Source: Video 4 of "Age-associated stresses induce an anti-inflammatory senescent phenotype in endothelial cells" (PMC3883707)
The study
The authors induce senescence in cultured human endothelial cells by oxidative stress, disturbed flow or hypoxia, and assess the cells' inflammatory state individually, using neutrophil adhesion and adhesion-molecule expression.

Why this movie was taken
It tests neutrophil-endothelial interactions under flow. Human umbilical vein endothelial cells (HUVECs) were treated with 0.2 mM H2O2; after about 3 days (caption), purified human neutrophils (1 million/ml) were perfused over them in a parallel flow chamber. The main text says the cells were TNFα-stimulated; this video's caption does not mention it. Single-panel, label-free phase contrast, no fluorescence. The red line was added by the authors around one senescent cell. Methods give 1 frame/s at 4 dyn/cm2, after lower-shear accumulation steps, so neutrophils may already be present at the start. Printed clock: 0 to about 119 s. The caption gives the bar as 20 µm, but this looks small for the cells; absolute scale is uncertain.

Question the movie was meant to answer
How do neutrophils under flow behave on the outlined senescent cell, and on the surrounding cells?

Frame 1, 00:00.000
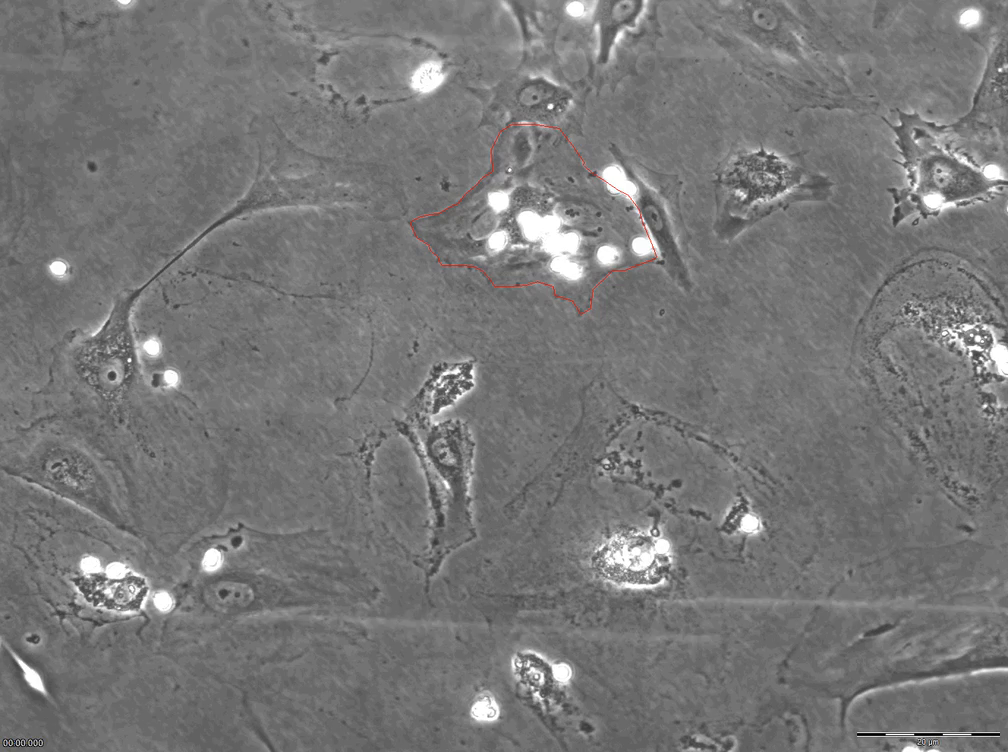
Endothelial cells line vessels and decide where leukocytes stop. When inflamed, they display selectins that catch passing neutrophils and let them roll, then chemokines that activate the neutrophils' β2 integrins, which lock onto ICAM-1 and hold the cell against shear. Here HUVECs were injured with H2O2 about three days earlier, and neutrophils perfused over them act as living probes of each cell's adhesiveness. The experiment asks whether a senescent cell captures and holds more of them than its neighbours do.

The endothelium is already disrupted: broad flat cells lie among thin, drawn-out ones and shrunken, granular cells that are probably damaged or dying, with much apparently bare or very thinly covered surface between them. Neutrophils have already accumulated, as round, phase-bright bodies. A dozen or more, partly merged by glare, crowd onto the outlined cell, mostly over its granular centre, while other cells carry none or only a few. Their rounded brightness suggests they sit on top, little spread, rather than flattened beneath the endothelium. One exception, beside the drawn-out cell, has a phase-dark patch on its upstream side, perhaps a flattened part of the neutrophil or debris.

The clustering fits locally high adhesion-molecule display, but neutrophils binding one another or a rough, damaged surface could contribute. One frame cannot separate firm arrest from slow rolling; the coming frames can, by showing which neutrophils hold their place under flow.

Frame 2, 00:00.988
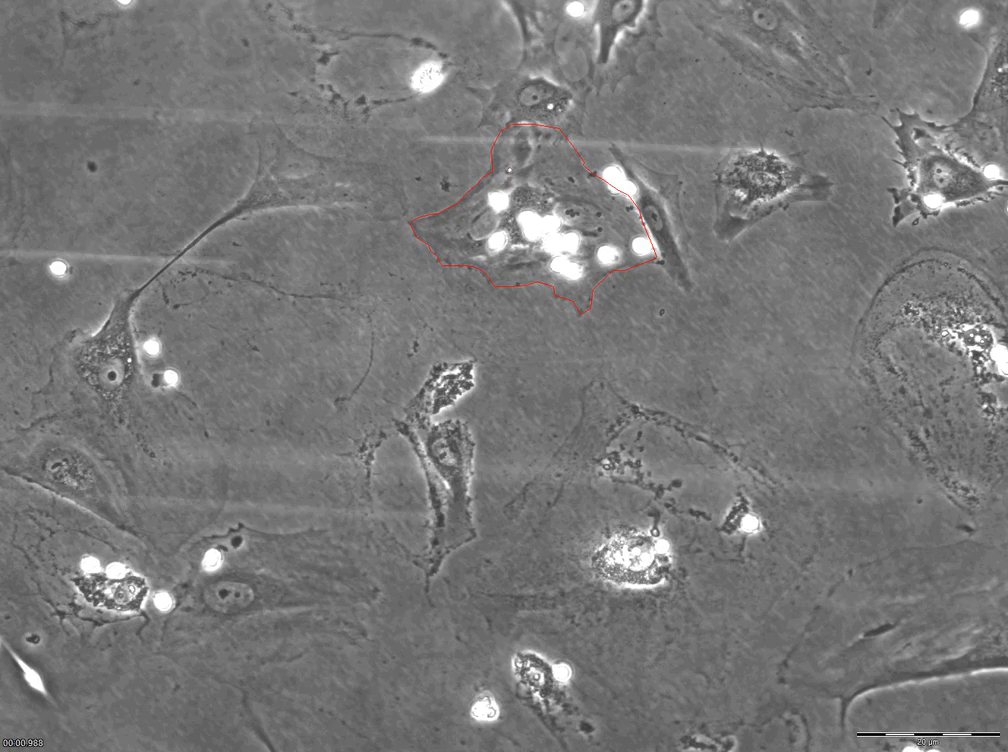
Flow is on, and the neutrophils already on the endothelium withstand it. Faint straight streaks, new since the last frame and all along one axis, are probably unattached neutrophils carried past and blurred during the exposure. One crosses the upper part of the outlined cell, yet no cell is added there. Passing neutrophils probably travel too fast or too far above the surface for selectins to catch them, and in other flow systems, capture becomes inefficient at shear this high.

Over the same second, every bound neutrophil I can follow, on the senescent cell and elsewhere, keeps its place. Typical selectin rolling, at several micrometres per second, would have shifted one by a noticeable fraction of its diameter, so these are arrested or rolling very slowly. That fits β2 integrins holding ICAM-1, though adhesion molecules are not visible here. The crowd therefore probably built up earlier, during the lower-shear steps. The endothelial cells are unchanged.

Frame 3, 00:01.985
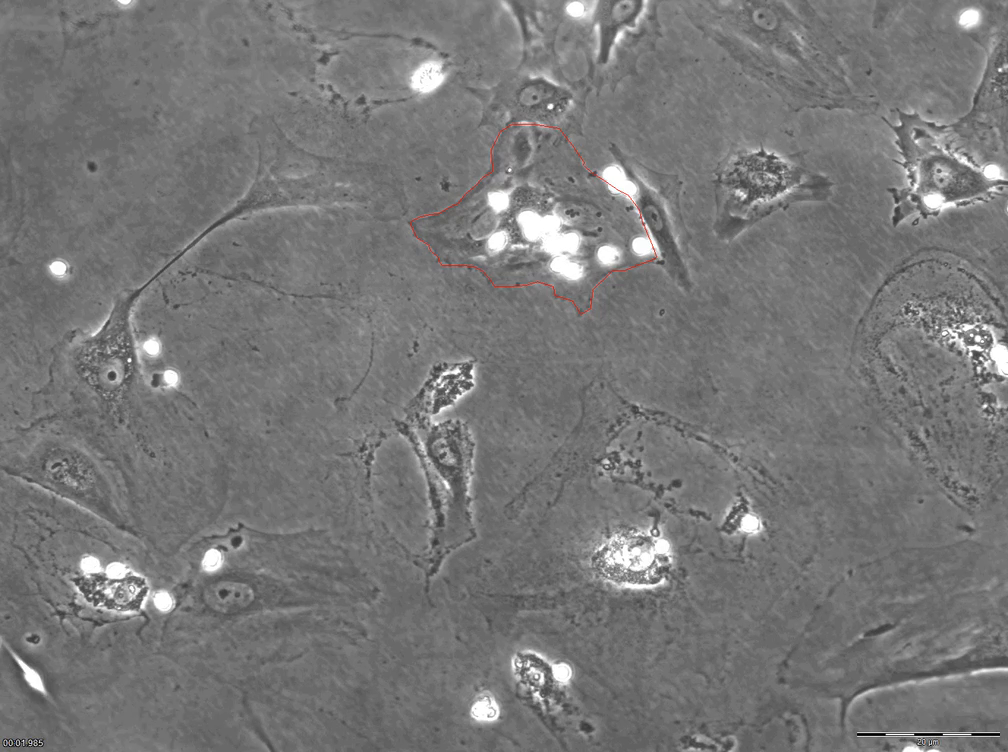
The attached neutrophils stay arrested for a second interval, with none visibly gained or lost on the senescent cell or its neighbours. The faint streaks have vanished and left no new cell along their paths, including the one over the outlined cell. This supports reading them as neutrophils swept past without being captured.

Two seconds without measurable displacement tightens the limit on rolling. Taking a neutrophil's own width, roughly 8-10 µm, as the ruler, any movement is probably slower than about 1 µm/s, which favours firm adhesion, probably through integrins. Holding firm is not special to the outlined cell, however: the single neutrophils on other cells and on apparently bare surface resist the flow equally well. So far the senescent cell differs in how many neutrophils it holds, not visibly in how firmly it holds them. The neutrophils remain mostly round and bright, with no visible crawling; the one beside the drawn-out cell keeps its phase-dark patch, which may be an already flattened edge. The endothelial cells are unchanged.

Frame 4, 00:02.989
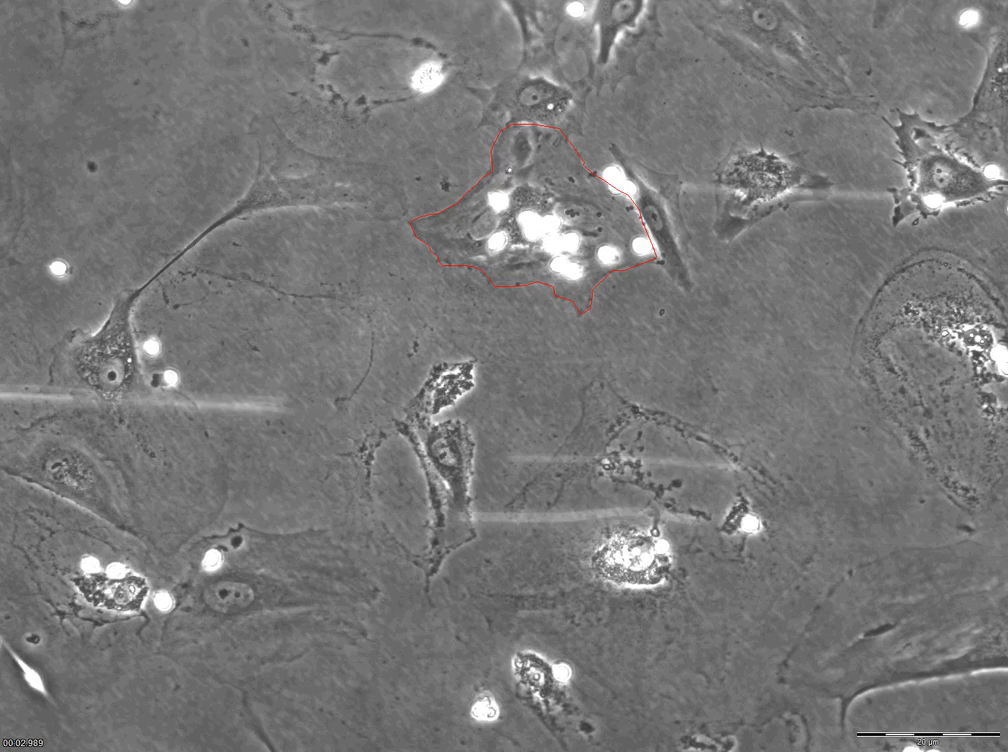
The flow is delivering neutrophils faster than this endothelium can catch them. At least four unattached cells are probably blurred into parallel streaks, each about ten or more neutrophil widths long. Even if the exposure filled the whole one-second interval, they would be travelling at roughly 100 µm/s, far above typical selectin rolling, so they are probably free in the stream rather than slowed by bonds. Their paths cross or skirt damaged granular endothelial cells and apparently bare surface, and none ends in a newly attached cell. One path bends as it crosses the raised, bright granular cell below, so that neutrophil probably ran close enough to the surface to be steered over it, and still was not caught.

No sharp streak crosses the outlined cell this time, so its unchanged crowd says nothing new about capture there. Its bound neutrophils, and those on surrounding cells, still hold position after three seconds. The contrast between fast passing cells and stationary ones, with no visible rollers between, supports firm adhesion established earlier, probably integrin-mediated. The neutrophils show no new spreading, and the endothelial cells are unchanged.

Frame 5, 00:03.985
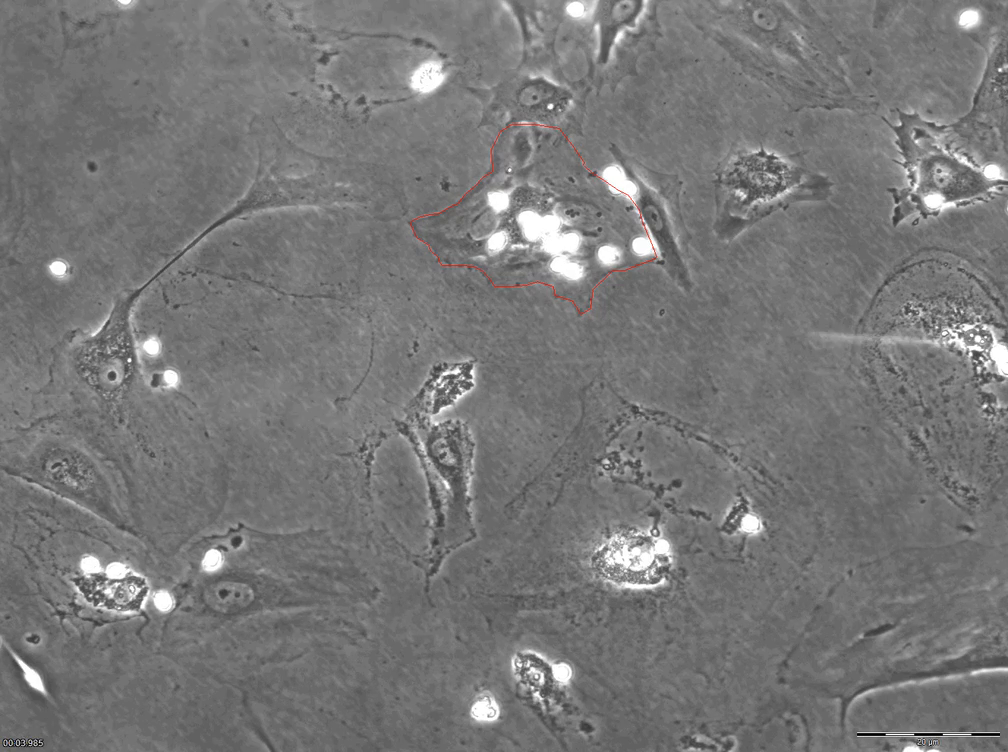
The four neutrophils that streaked past a second ago have gone without any of them attaching. Only one sharp new streak appears, running onto the large, ring-shaped granular cell downstream or upstream of the senescent one (flow direction cannot be read from a single blur). It reaches that cell's granular patch, where bright bodies already sat, and I see no added neutrophil there. So even a path over a surface that already holds cells does not guarantee capture, probably because selectin bonds have too little time to form, or because the neutrophil passes above their reach. Broad, faint streaks elsewhere are probably neutrophils much higher in the stream.

Delivery near the surface is also uneven, from almost no sharp passers in one frame to about four in another, so a few seconds without capture on the senescent cell is weak evidence about its capture rate. No sharp streak crosses it now. Its crowd and the neutrophils elsewhere remain in place and round after four seconds, consistent with continued firm arrest, and the endothelial cells are unchanged.

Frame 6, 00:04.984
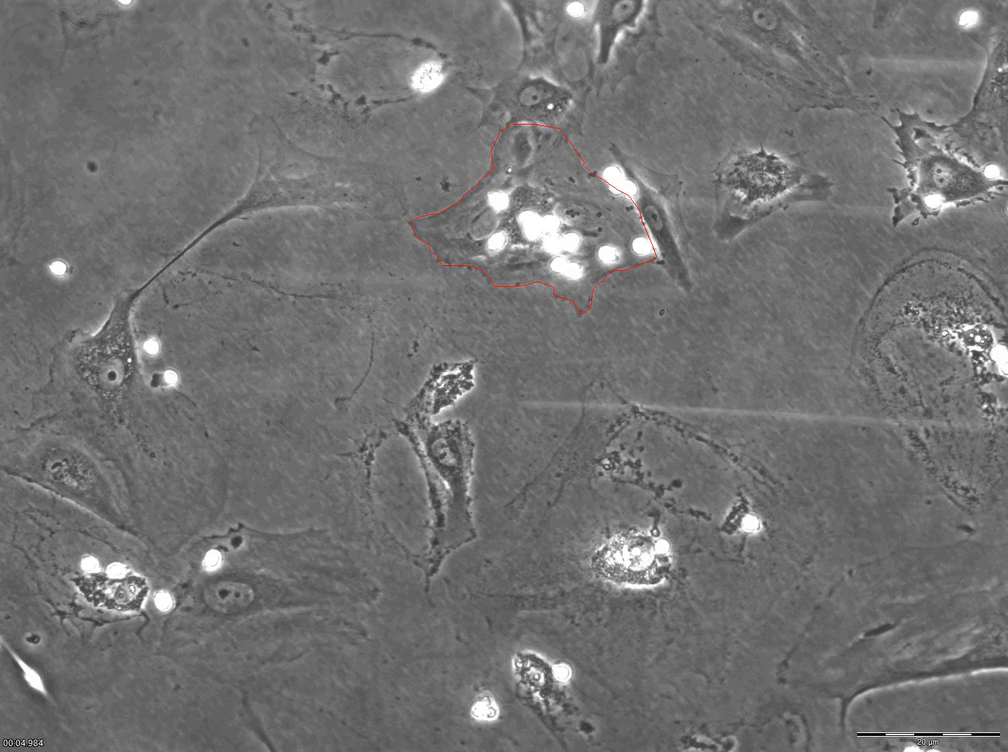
The stream carries another group of neutrophils over the endothelium without any visible attachment. At least three leave new streaks, and the longest spans about 25 neutrophil widths, from near the granular, drawn-out cell below the senescent one to the lower part of the ring-shaped cell. Even if the exposure lasted the full second, that means at least about 200 µm/s, so the earlier figure of 100 µm/s was only a lower bound. The differing streak lengths probably reflect different heights in the flow, since fluid moves faster away from the wall, where selectins cannot reach.

A second passer crosses the gap between the slender cell beside the senescent cell and the spiky cell beyond it. A very faint trace may skirt the senescent cell's lower margin, but no neutrophil is added there. The ring-shaped cell also shows no gain from the previous second's passer. The bound neutrophils stay put and round after five seconds, and the endothelial cells are unchanged.

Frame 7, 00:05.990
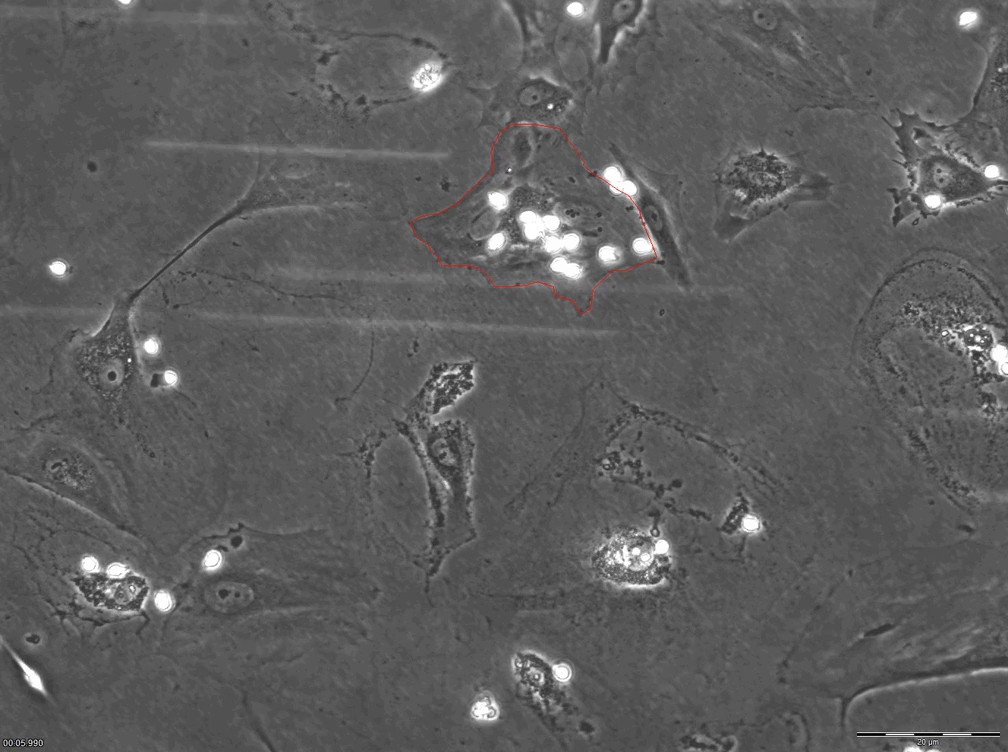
The flow now carries a neutrophil directly over the senescent cell without its being caught, a more direct test of capture there than the last few seconds gave. A faint streak about 30 neutrophil widths long crosses the cell's lower margin, just below the bound crowd, and continues past the neighbouring slender cell. At least three other passers streak along the same axis, one ending just short of the senescent cell's upper flank. None leaves a new attached cell. The crossing neutrophil probably travelled too fast, or too high, for selectins to engage, so its escape does not show that this cell lacks adhesion molecules.

The bound neutrophils hold through six seconds; their smaller outlines reflect a dimmer image, not contraction. With less glare, the crowd resolves into about 14 cells, including those at the edge. The group at the upper flank is three overlapping neutrophils, one of them partly hidden on the cell's margin. Many touch, so neutrophil-neutrophil contact may help hold the cluster, but isolated ones resist flow equally well.

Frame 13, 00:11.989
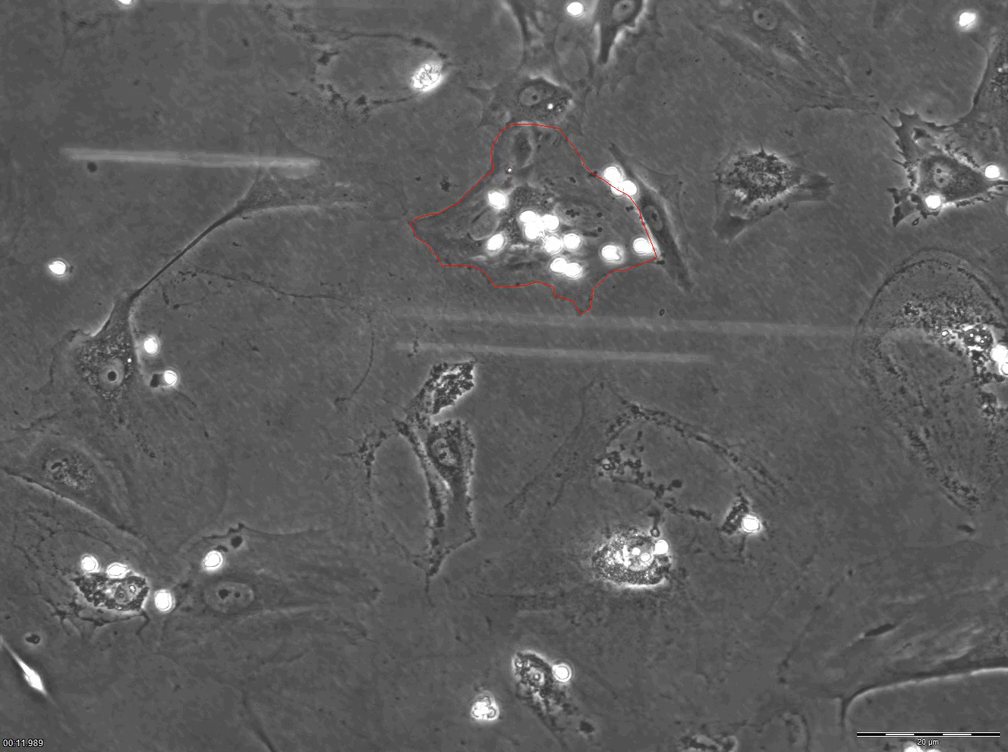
Firm adhesion keeps the crowd on the senescent cell in place: over six more seconds no bound neutrophil visibly leaves and none is added, there or on the surrounding cells. Passers keep coming in uneven bursts, and one of the latest skirts the outlined cell's lower tip before running on to the ring-shaped cell. No streak clearly crosses the senescent cell's crowded centre, so the interval shows retention better than it tests capture.

Not every bound neutrophil is completely fixed. One near the cell's lower flank, next to the neutrophil at its edge, seems to have shifted about a fifth of its width along the flow axis toward that neighbour, while those around it stayed put, which argues against stage drift. That is roughly 0.3 µm/s, far slower than typical selectin rolling. It could be early integrin-dependent crawling or shear pushing the cell body over its adhesions; the shift is small, so continued movement would be needed to confirm it. The endothelial cells are unchanged.

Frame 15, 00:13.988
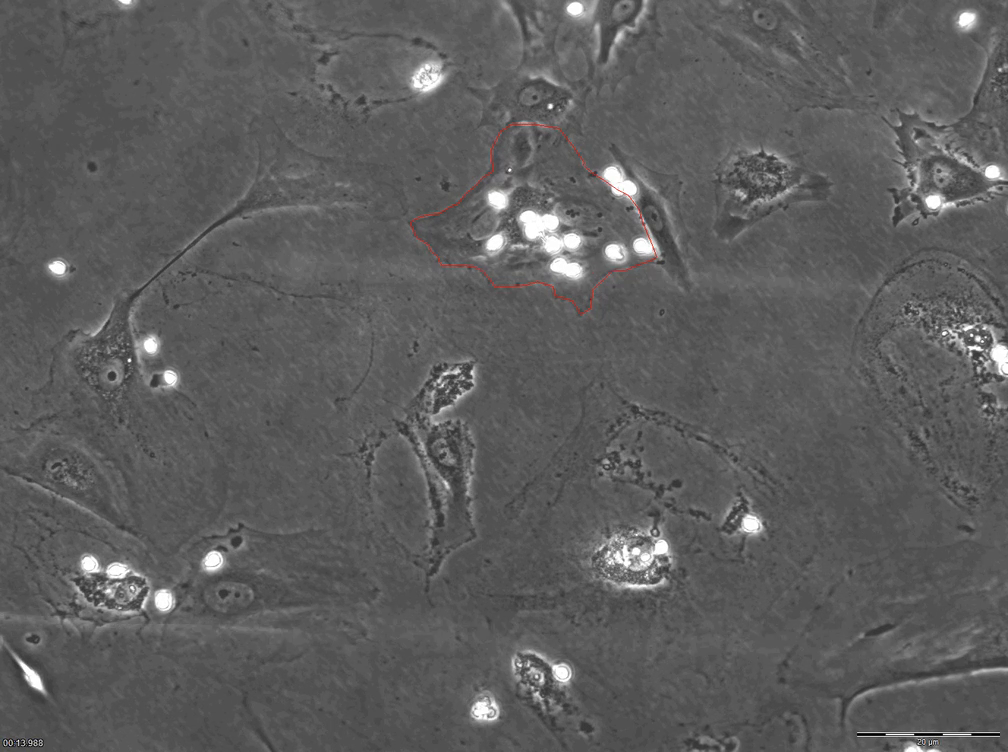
One neutrophil on the senescent cell is now creeping rather than fully arrested. The cell near the lower flank has shifted about another fifth of its width toward its neighbour at the edge, while that neighbour and the central crowd stay put. The repeated shift in the same direction strengthens the earlier, tentative reading of movement. It comes to very roughly 1 µm/s, compared with about 0.3 µm/s before, though such small shifts make the speed uncertain. This is fast for neutrophil crawling in other systems (often about 0.1-0.3 µm/s) and slow for selectin rolling. Very slow rolling, with bonds breaking and re-forming under shear, or drag across weakening adhesions therefore now seems likelier than crawling.

Meanwhile, passing traffic is sparse: a broad, very faint streak crosses the senescent cell's lower part, probably a neutrophil high above the surface, and no cell is added there. The other bound neutrophils hold position, and the endothelial cells are unchanged.

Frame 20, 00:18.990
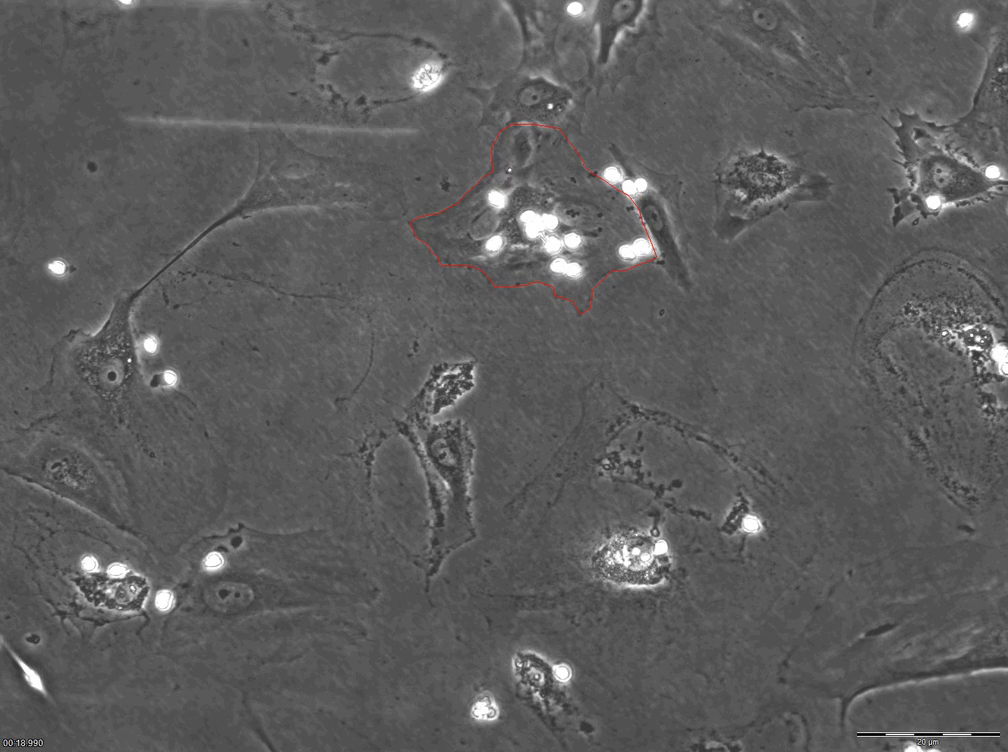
A neutrophil at the senescent cell's upper flank has been displaced, not newly caught. Three neutrophils overlapped there; from about 15 s the partly hidden one on the cell's margin slid downstream against its neighbour, and by 18 s its place was empty. Now one of them sits on the far side of that neighbour, just outside the outline and probably over the slender endothelial cell. The group still numbers three, so this shows weakening adhesion and rearrangement under shear rather than capture from the stream.

The creeping neutrophil near the lower flank moved about one width in five seconds and now touches its neighbour at the edge. It averaged roughly 2 µm/s, with little sign of slowing yet. Sustained movement in one direction supports slow rolling or drag across weak adhesions, and suggests that the flow runs from the crowd toward the slender cell. Contact between neutrophils may now help hold it.

Several passers cross the senescent cell between about 15 and 18 s, some directly over its crowd, and none is added. Most leave broad or faint streaks, so they may pass above selectin reach. The central crowd, and neutrophils elsewhere, remain firmly arrested.

